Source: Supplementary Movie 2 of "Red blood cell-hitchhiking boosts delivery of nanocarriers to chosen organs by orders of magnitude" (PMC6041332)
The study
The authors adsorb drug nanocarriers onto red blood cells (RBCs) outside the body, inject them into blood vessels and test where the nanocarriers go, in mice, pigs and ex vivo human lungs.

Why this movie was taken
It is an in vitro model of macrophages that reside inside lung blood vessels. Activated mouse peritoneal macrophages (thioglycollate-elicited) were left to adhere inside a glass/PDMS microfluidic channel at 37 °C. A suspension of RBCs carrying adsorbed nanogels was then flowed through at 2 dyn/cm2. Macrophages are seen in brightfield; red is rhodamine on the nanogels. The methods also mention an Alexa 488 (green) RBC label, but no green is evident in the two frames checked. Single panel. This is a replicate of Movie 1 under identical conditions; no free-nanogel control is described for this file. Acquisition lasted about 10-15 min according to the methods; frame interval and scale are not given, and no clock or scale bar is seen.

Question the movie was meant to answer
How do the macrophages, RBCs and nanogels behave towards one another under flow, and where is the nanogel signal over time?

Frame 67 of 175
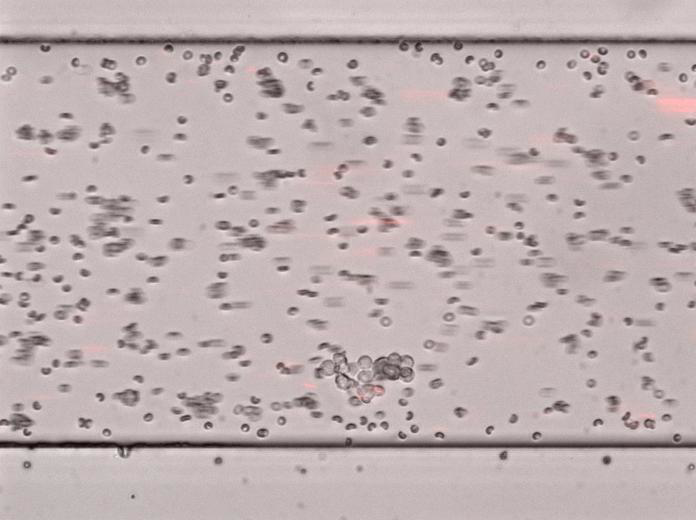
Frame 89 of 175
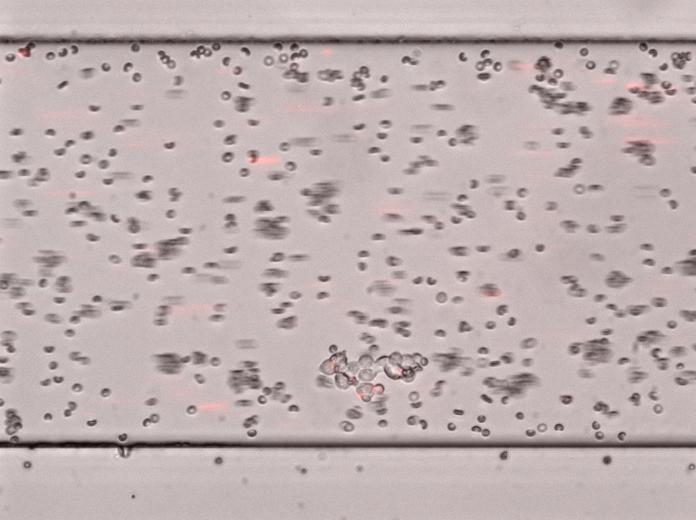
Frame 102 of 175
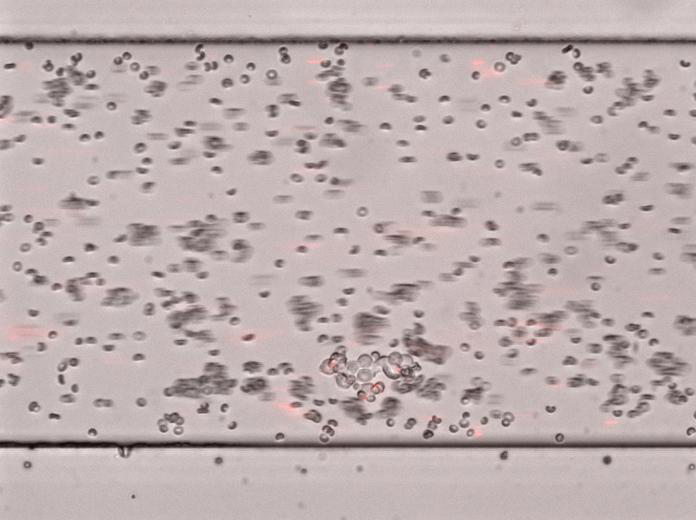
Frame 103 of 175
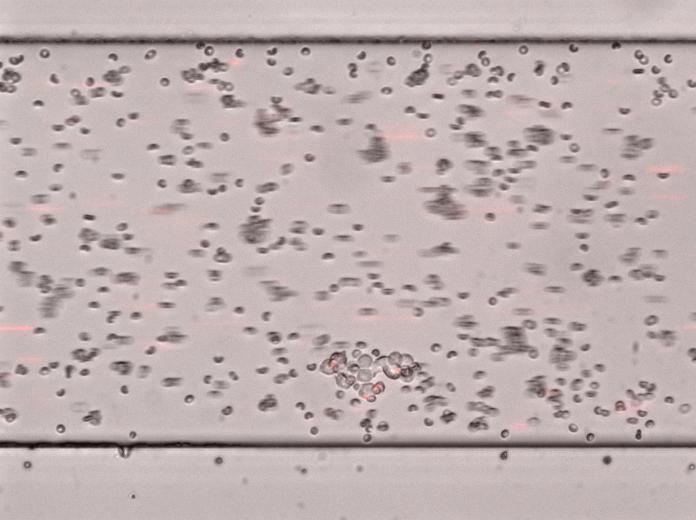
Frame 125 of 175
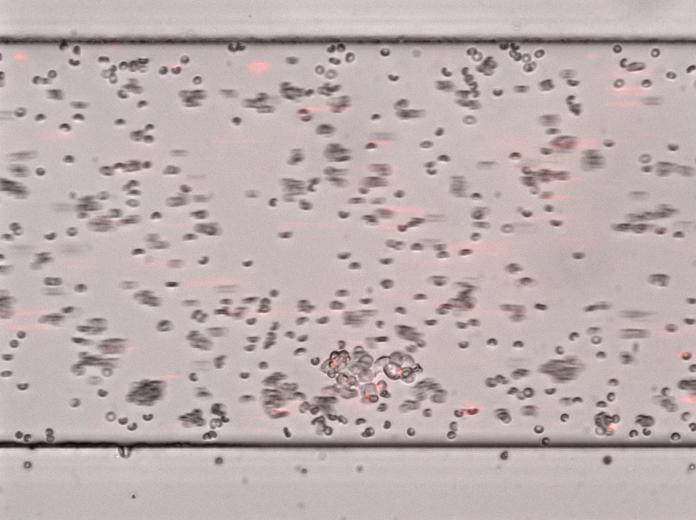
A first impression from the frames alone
Capture occurs in rare, single-frame jumps rather than steady uptake. Seen: the site gains signal within single frames near 53, 134 (about two and a half times stronger) and 172, separated by long plateaus with many RBC contacts. The two ends do not brighten at 134, which argues against an exposure change. Inference: delivery is quantal, dominated by a few heavily loaded RBCs or aggregates, so mean nanogel per RBC may poorly predict delivery to macrophages.

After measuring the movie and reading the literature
Nanogel signal reached two sites in sudden jumps
In two movies, two of four measured macrophage sites gained most or all of their nanogel signal in three abrupt jumps rather than steadily, and late in one movie the detectable nanogel rode mainly on clumps of red cells; whether clumps caused the jumps is untested.

The decisive test of cause cannot be run: red and brightfield are not simultaneous and no RBC label is visible, so the load of an arriving cell cannot be read before contact. No free-nanogel or RBC-only movie exists. What follows is three events in two movies.

Macrophages stuck in a flow channel meet red blood cells (RBCs) carrying red nanogels. The first reader saw three single-frame jumps at one protruding macrophage. Two of three hold. At frame 134 the site goes from 35 to 82 units and stays there; no sustained step in 282 background regions exceeded 17. Over frames 51-53 it rises from nothing to about 25 as labelled RBC-like bodies attach. The frame 172 peak coincides with overlying dark cells and is rejected.

Several measurements limit the claim. Signal creeps up during the plateau while backgrounds do not. The other two sites in this movie brighten in increments no larger than background steps. Formal model fits prefer steps even in background, so they prove nothing. In Movie 1 the one cluster measured goes from 0 to 165 in one frame and never gains lastingly again. Jumps are thus shown at two of four sites. Contact is not limiting: an RBC sits beside the protruding site in 71 of 80 plateau frames.

What arrives? Average RBCs carry about one unit, so a jump equals tens to over a hundred of them, within the upper tail of passing objects. When Movie 1 slows, an artefact appears: moving nanogels are drawn about 28 pixels from their carriers. Corrected, about 70% of red falls on RBC objects, on clumps rather than singles. The offset was fitted, which favours clumps, and very faint single-cell loads could be lost to compression.

A rare nanogel-rich object delivering much of the dose in one contact is the best explanation. Whether it is a clump or one heavily loaded RBC is open: clump cover was unusual before one of three jumps, and at 134 an RBC-sized red body appears. Jumps show retention, not internalisation.

The paper reports grabbing and an average gain, attributes variability to macrophages, and reports no nanogel-induced agglutination, as does a related study. I saw no time course in the figures opened. Discrete random dosing is known; stepwise gain from RBC-borne carriers under flow I did not find. Raw channels, a visible RBC label and faster frames would decide.

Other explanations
Clump as the cause: about 40%. For: point 4 and Movie 1 frame 17. Against: cover test positive for 1 of 3 jumps.

Single heavily loaded RBC as the cause: about 35%. For: at 134-135 a dark-rimmed RBC-sized body with red inside appears. Against: thresholded single RBCs in Movie 1 reach at most 9 units, below every jump. Faint loads of 0.65 units or less are largely erased by compression.

Free nanogel aggregates: about 10%. Red blobs off RBCs in the published frames suggest them; most move onto clumps once the offset is corrected, but about 30% do not.

Engulfment or redistribution raising visible signal without a new arrival: about 10%; cannot be separated.

Focus or display artefact: about 5% for the 3 events, since the jumps persist and background ROIs do not step; it is the best account of 172.

Steady uptake: contradicted by jump size at the protruding site and in Movie 1; acceptable for the left and right ends.

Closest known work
Nearest: PMC6041332 (opened; source). Same experiment and same grabbing of RBC-borne nanogels, reported as an average gain. Left as new: stepwise gain at 2 of 4 measured sites, and detectable red mainly on clumps in the last frames of Movie 1.

PMC6538724 (opened, passages): dose per cell arises from random discrete capture of particles or agglomerates by endosomes. Same idea of discrete dosing; no RBC carrier, flow or live steps.

PMC5785499 (opened, passages): nanogels on RBCs cause no significant agglutination in well assays; loading given as a mean. The Movie 1 clumps sit awkwardly with it, but no RBC-only control movie shows whether nanogels cause them.

PMC11887565 (opened, passages): RBC-borne E. coli removed by alveolar macrophages in a flow chamber; bulk fluorescence over 60 min, no single-event kinetics in the passages read.

PMC6435805 (opened, passages): some nanoparticles enlarge RBC aggregates, polymeric ones do not.

PMC9287723 (opened, passages): nanoparticles link rabbit but not mouse or human RBCs.

PMC6410693 (search result only): static transfer of E. coli from RBCs to macrophages. Craig 2002, immune-complex transfer: citation only, not read.

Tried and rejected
Exposure, duplicate-frame and global-brightness causes: no sign.
Frame 172 as a jump: rejected.
BIC step-versus-continuous comparison: not usable as evidence, because it prefers steps in background ROIs too.
Clump cover as predictor of jumps: 1 of 3.
Zero-offset colocalisation: misleading because of the channel lag.
Single RBCs undetectable: test discs at 1.3 units returned 0.40-0.61 after JPEG, so the mean load should show; 0.3 units returned 0.0 and 0.65 returned 0.10-0.39. The actual codec was not reproduced.
Movie 1 loss of about half the signal after frame 18: unresolved; bleaching, rotation, clipping or shedding.
Not runnable: free-nanogel control, RBC-only clump control, unsaturated raw channels, visible RBC label.

